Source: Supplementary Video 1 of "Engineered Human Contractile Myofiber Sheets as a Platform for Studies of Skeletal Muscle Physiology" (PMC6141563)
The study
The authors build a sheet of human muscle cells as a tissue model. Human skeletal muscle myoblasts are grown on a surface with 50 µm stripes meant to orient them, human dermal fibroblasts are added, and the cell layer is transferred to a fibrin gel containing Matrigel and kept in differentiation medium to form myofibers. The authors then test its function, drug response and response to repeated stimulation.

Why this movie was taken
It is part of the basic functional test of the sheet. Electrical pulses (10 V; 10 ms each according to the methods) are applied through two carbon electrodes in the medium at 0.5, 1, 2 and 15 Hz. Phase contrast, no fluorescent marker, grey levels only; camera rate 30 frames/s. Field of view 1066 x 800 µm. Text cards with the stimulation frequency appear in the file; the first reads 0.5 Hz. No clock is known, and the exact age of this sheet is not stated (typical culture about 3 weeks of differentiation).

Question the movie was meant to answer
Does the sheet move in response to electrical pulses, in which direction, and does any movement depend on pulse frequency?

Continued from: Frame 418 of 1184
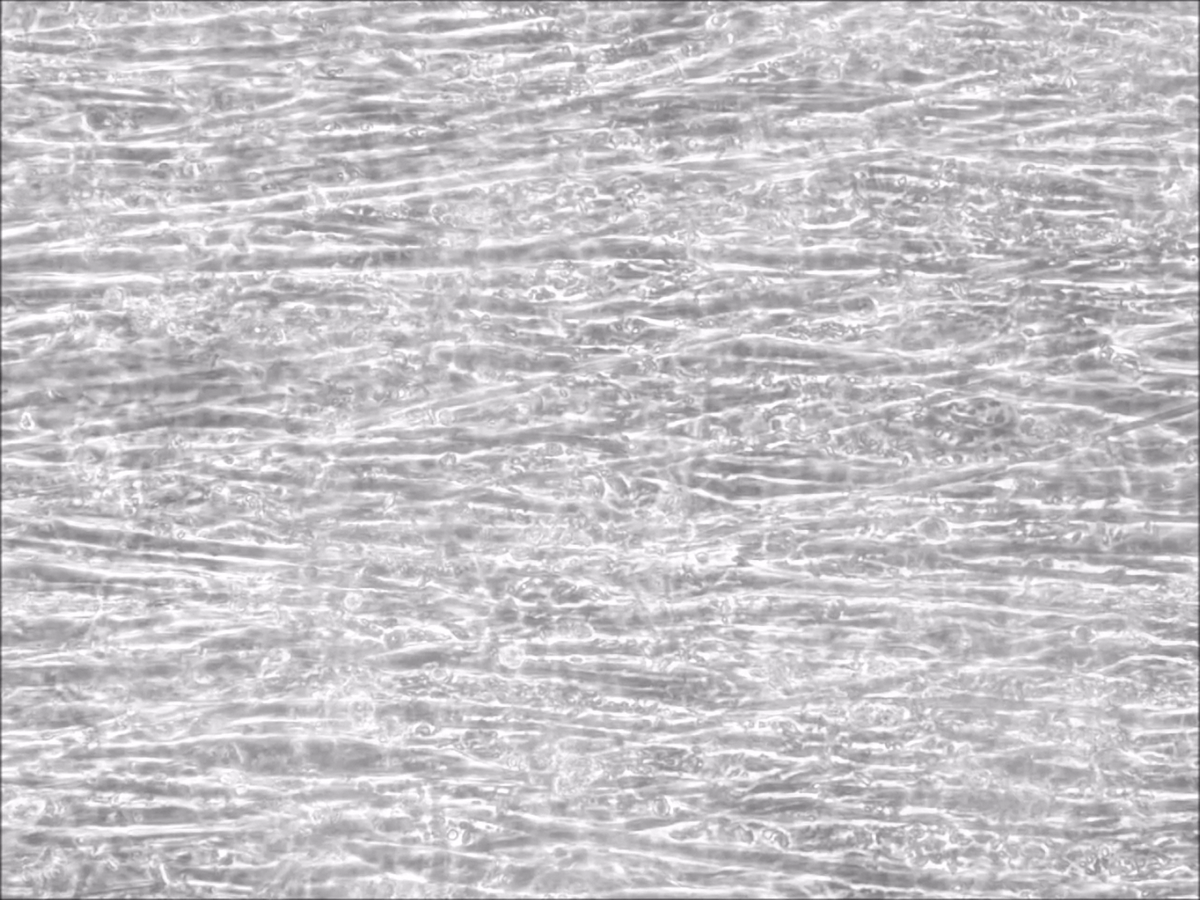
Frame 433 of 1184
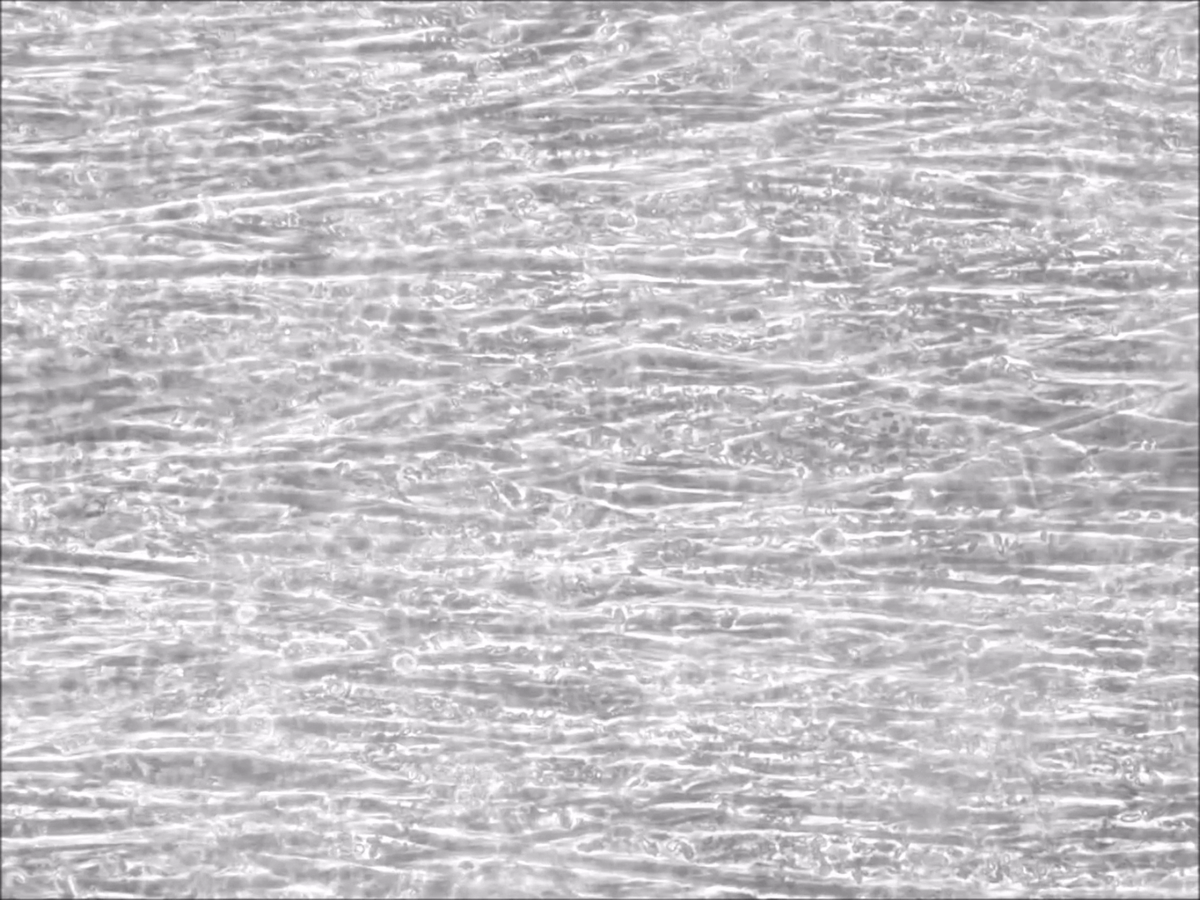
The myofibers break their rest and shorten together, the first contraction seen in the 1 Hz clip. They hold still until about frame 427, then draw fibers and round cells about 41 µm along the fiber axis by frame 429, 84 µm by frame 431 and only some 10 µm more by frame 433. This deceleration probably marks the approach to peak, where crossbridge force is balanced by stretched gel and matrix. Displacement is nearly equal across the field, with under 10 µm of sideways drift, so most shortening again sums from outside it.

The nearly 95 µm excursion and its time course match the first 0.5 Hz twitch, and exceed the last of that series, which reached about 83 µm. Whatever reduced the later 0.5 Hz twitches has therefore recovered during rest, and excitability is intact. About 1.5 s of quiet beforehand supports a late start to pacing, without excluding a missed pulse. A first twitch from rest cannot test frequency dependence; another about 1 s later would support 1 Hz pacing.

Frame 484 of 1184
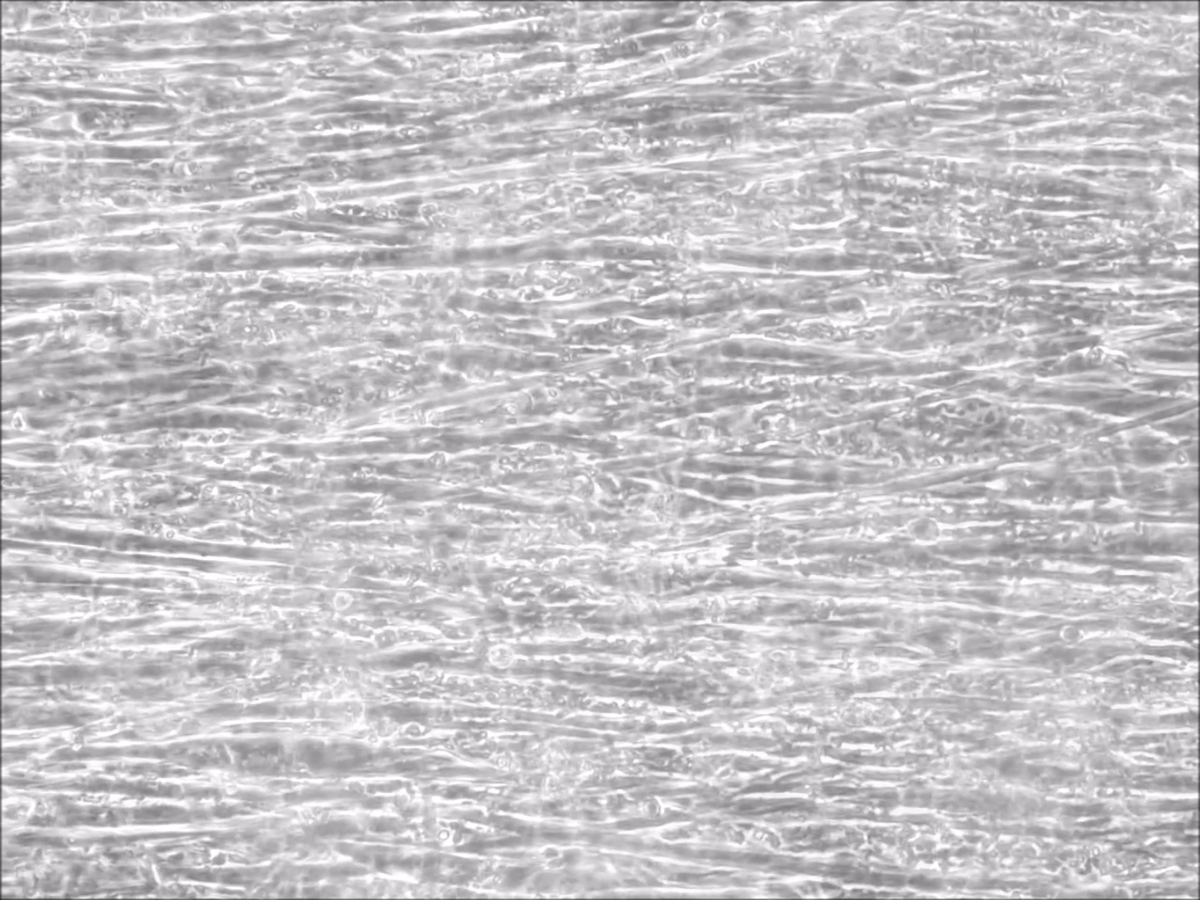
The myofibers now follow 1 Hz pacing with separate, nearly complete twitches. After the first contraction relaxes, fibers and round cells are again pulled together along the fiber axis, about 80 µm within 0.1 s (frames 458–461). That onset is 30 frames (1.0 s) after the first, as predicted, though no pulse marker is visible, and the pull is as abrupt as at 0.5 Hz.

The sheet holds near its peak for about 0.1 s, then takes 0.6–0.7 s to slide back, slowing at the end. It is within about 2 µm of its position one second earlier, so successive cycles match. The second peak lies about as far from the original rest as the first, 93 against 95 µm, so the twitches do not yet sum, and calcium release is probably still recovering well between pulses.

Relaxation, however, now fills the whole cycle. The sheet was still creeping back just before the second pull, about 8 µm short of its original rest, so the second pull itself travels only about 85 µm. At 2 Hz, the next pulse should arrive mid-relaxation.

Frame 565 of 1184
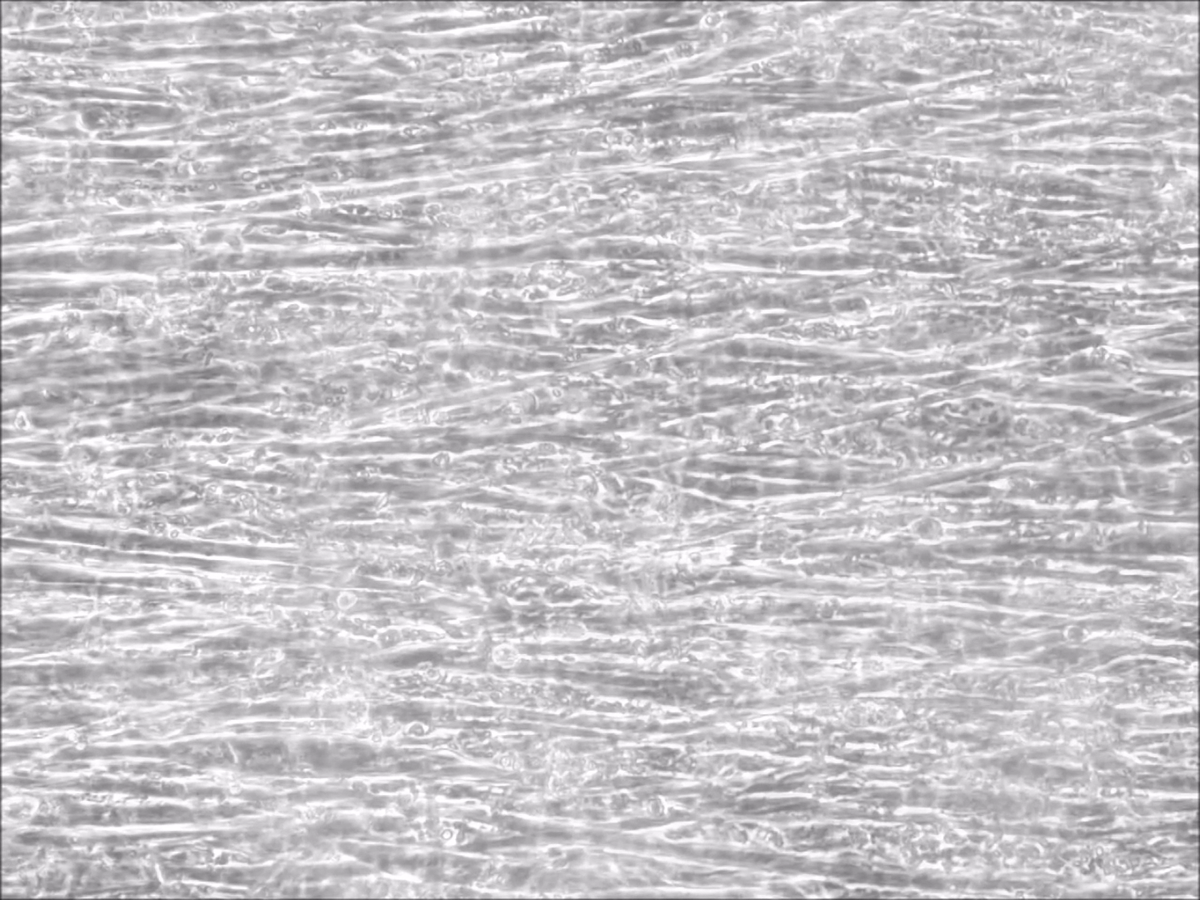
The myofibers twitch twice more at 1 Hz, then relax and stay quiet, so the pulses have probably stopped. The third and fourth pulls begin near frames 487 and 517, again 30 frames (1.0 s) apart, and carry fibers and round cells together along the fiber axis. Their peaks lie 88 and 84 µm from the original rest, against 95 and 93 µm for the first two. The progressive loss resembles that at 0.5 Hz and could be early fatigue or smaller calcium release. Each pull starts from about 8 µm of unrelaxed shortening, so 1 Hz leaves slightly too little time for full relaxation but the twitches stay separate.

After the fourth twitch the sheet is still about 24 µm from its final position near frame 535, recovers half or more of that in the next 0.13 s, then creeps ever more slowly. This tail could be SERCA clearing the last calcium or slow viscoelastic recoil of the gel; motion alone cannot separate them.

Another pull was due near frame 547, but none appears. Pacing having ended fits better than sudden failure, although no pulse marker confirms it, and the quiet argues against spontaneous beating. At frame 565 the sheet is still about 5 µm short of its rest at the start of the clip.

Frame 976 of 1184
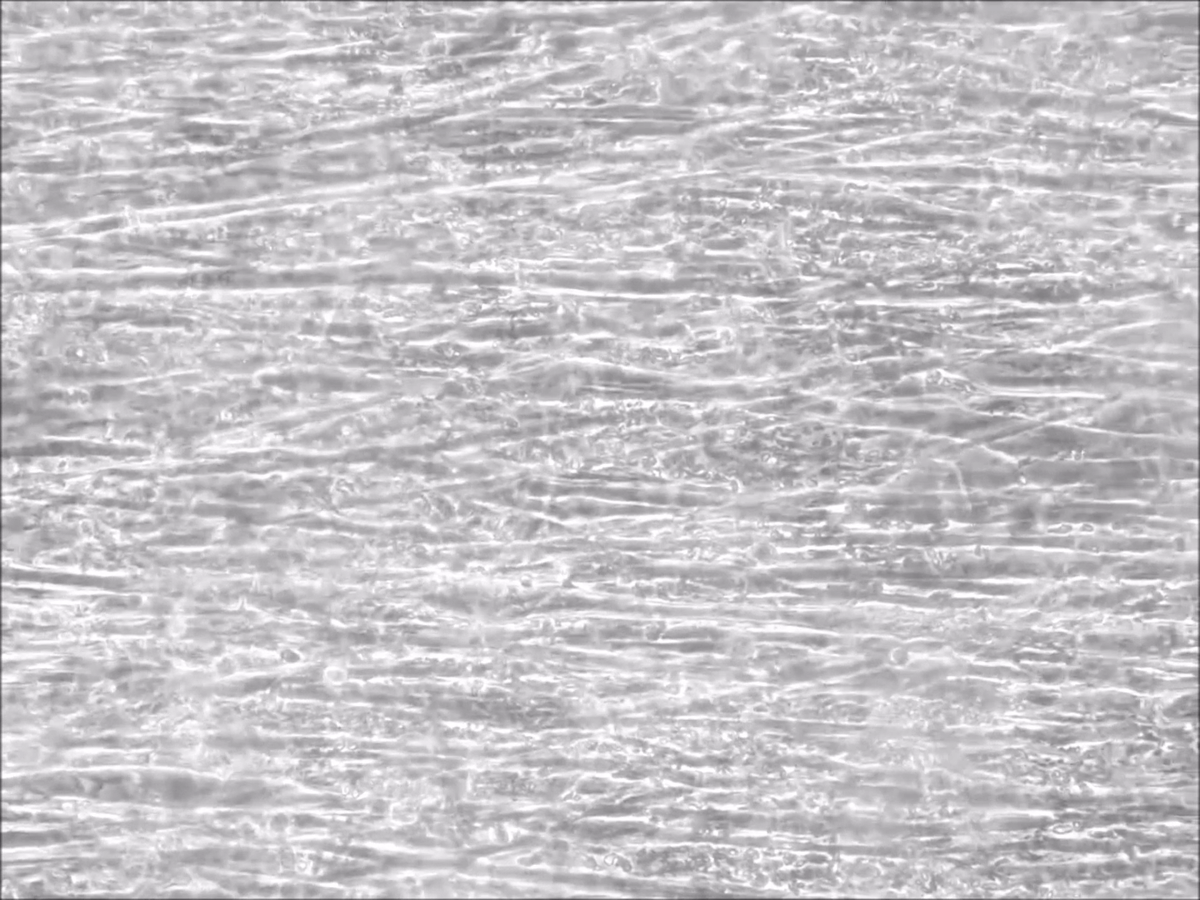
The myofibers pass from separate twitches to summed contraction as pulses come closer together. A card reading "Twitch → Tetanus [2.0 Hz]" opens the first clip; after about 1 s of rest, eight pulls follow from frame 663 at about 0.5 s intervals. The sheet moves 98 µm on the first, is still 70 µm from rest when the second arrives, and climbs to about 119 µm on the third. Calcium is probably released again before SERCA has cleared it, so each response adds to the last: an unfused tetanus with a ripple of about 30–50 µm. Peaks and troughs then sag, from 119 and 87 µm to 101 and 64 µm. Such sag is known from unfused tetani of fast-twitch muscle, where shorter twitches impair summation (PMC5358005); fatigue is another explanation. After the last pull the sheet relaxes to within about 8 µm of rest.

A second card reads "Tetanus [15 Hz]". The sheet begins at its original rest, stays still for almost 2 s, then pulls from about frame 967. The first 0.13 s is as fast as a twitch, about 107 µm, but where a twitch would turn back the sheet keeps going, reaching about 150 µm at frame 976 and still moving. This suggests that later pulses sustain crossbridge force while the gel stretches further. The sheet still moves nearly as one layer, with about 20 µm of sideways drift. Whether it holds a plateau is not yet seen.

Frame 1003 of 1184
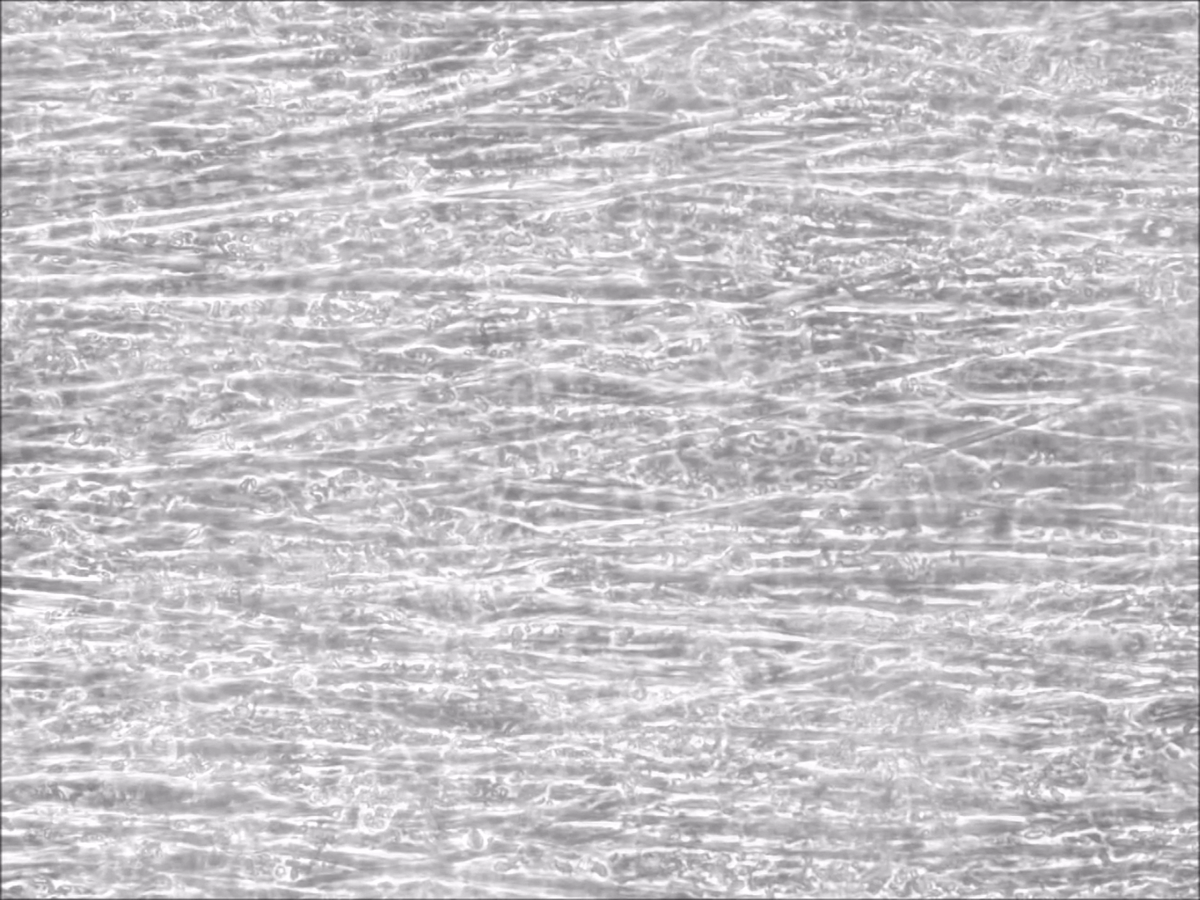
The myofibers slow and settle into a sustained contraction, as expected of a fused tetanus. Fibers and round cells creep another 30 µm along the fiber axis, two thirds of it by frame 985, and reach about 180 µm from rest, roughly twice a single twitch. A twitch lingers at its peak for only about 0.1 s; here the sheet still creeps in the pulling direction about 1 s after the pull began, with no return. Calcium release is probably outpacing SERCA, keeping troponin occupied until crossbridge force balances the stretched gel. The slow final creep could be rising force or a viscoelastic gel yielding under steady load.

The fibers regain sharp focus as movement slows. Spacing within the field hardly changes even now, although one side of the sheet travels about 15 µm further than the other across the fibers, and sideways drift reaches about 25 µm. The field is thus still mostly pulled as one layer.

A rounded, hooked outline comes into view near one edge of the field from about frame 981, beside a fork between fibers, and travels with the sheet. It could be a fiber end that has slipped or detached under the larger pull, or a strand tilted into focus. No 67 ms ripple is visible, but the camera takes only two frames per pulse, so a small one could be missed.

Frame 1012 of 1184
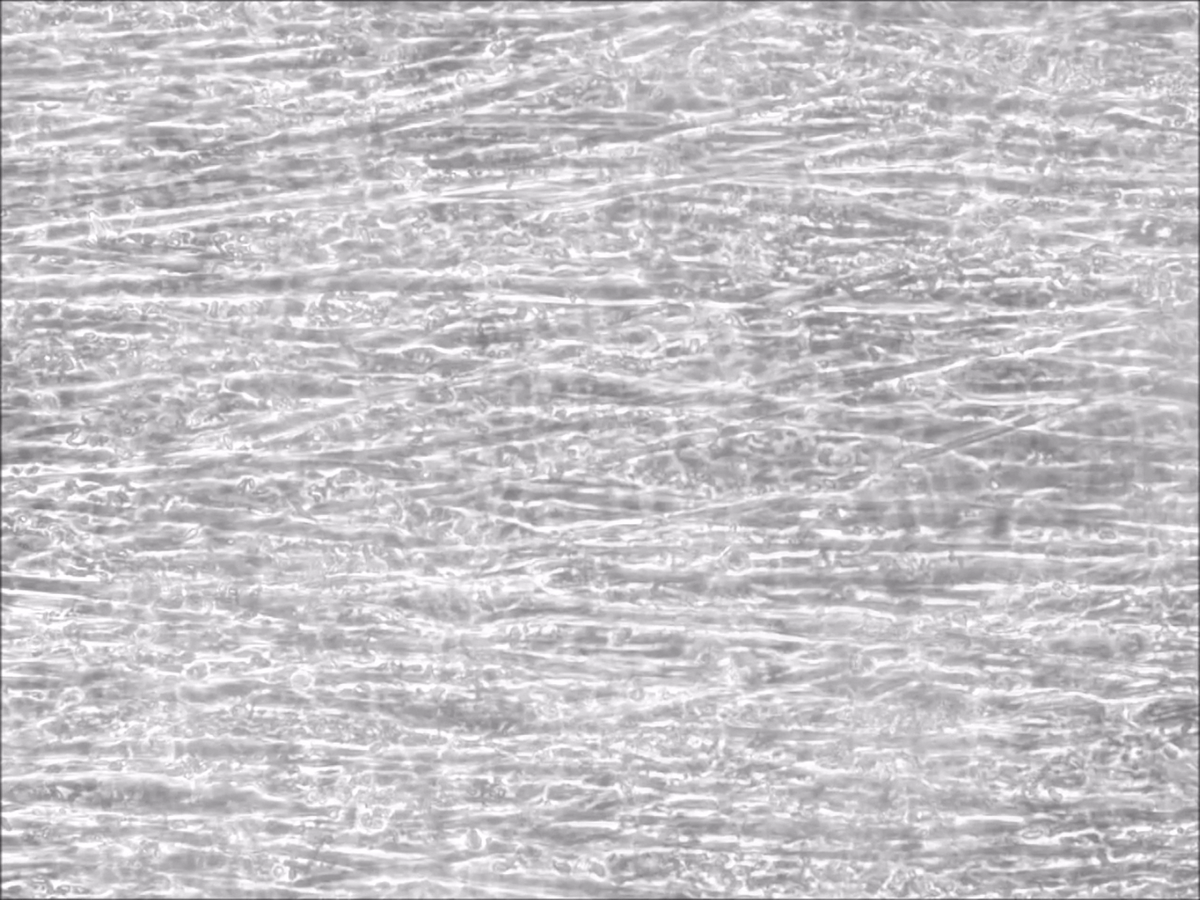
The myofibers hold the fused contraction for another nine frames (0.3 s). Fibers and round cells keep their places along the fiber axis, about 181 µm beyond rest, adding only 1–2 µm in the pulling direction, with no slide back.

To hold the sheet here against the stretched gel, crossbridge force must stay nearly steady, so calcium is probably being kept high by pulses arriving faster than SERCA can clear it. Residual creep in the direction of pull argues against any early loss of force. At 15 Hz the pulses would arrive every second camera frame, so views two frames apart could hide a ripple by catching the same phase; nothing larger than flicker appears. The contrast with 2 Hz, where the sheet fell back 30–50 µm between pulses, is what a fused tetanus predicts.

The hooked outline beside the fork grows more distinct while it moves with the sheet, so the change there is still developing under load.

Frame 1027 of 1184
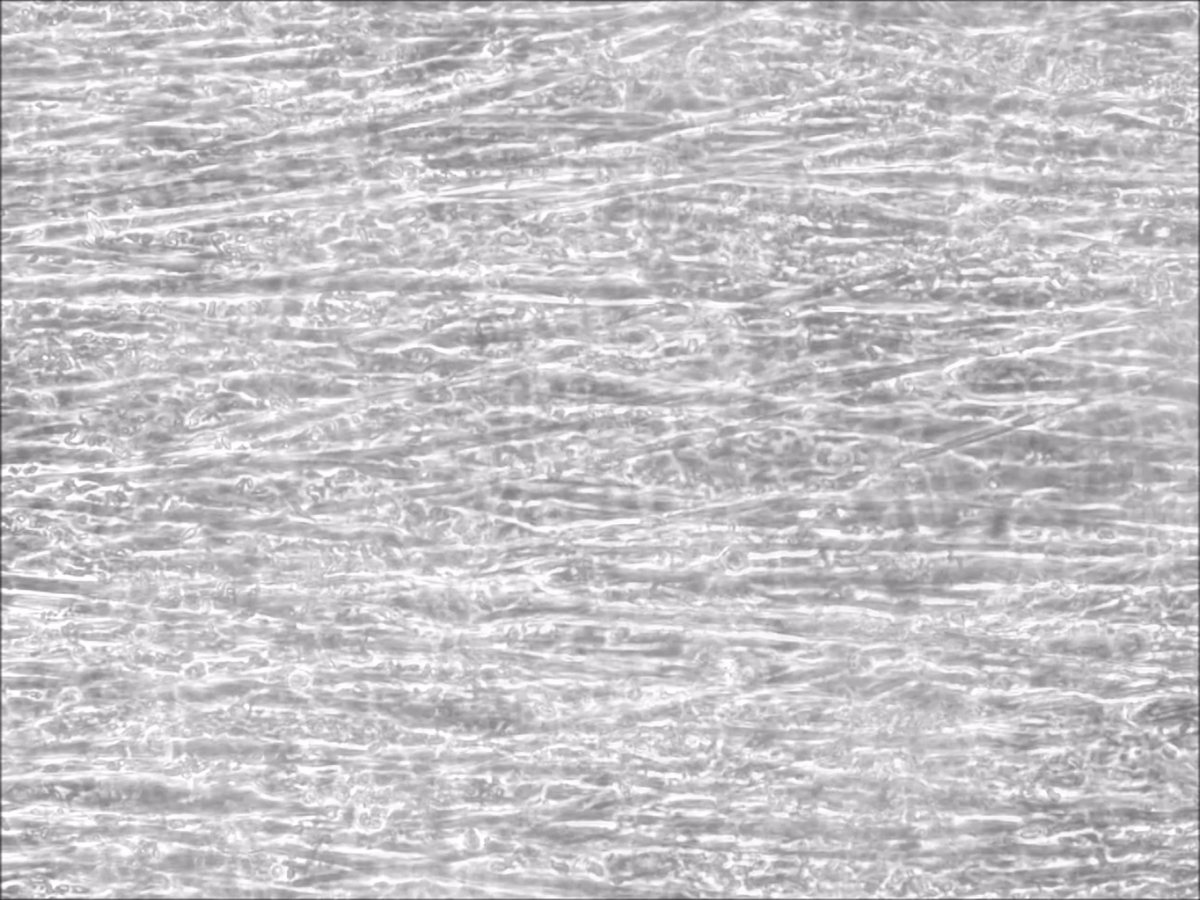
The myofibers keep up the fused contraction for another 15 frames (0.5 s). Fibers and the round cells between them hold about 183 µm from rest, again creeping only 1–2 µm in the pulling direction, with no slide back or visible ripple.

Immature fibers might have sagged here as calcium handling or ATP supply fell behind, but this sheet does not give way; it still edges forward. That direction fits a gel yielding slowly under a steady load, or force still rising slightly, and fits neither fatigue nor rest. Calcium release and ATP supply therefore probably keep pace with demand for at least the 2 s since the pull began, although neither is measured. The steadiness also differs from 2 Hz, where successive peaks declined.

The hooked outline near the edge continues to sharpen and stays attached to the moving layer.

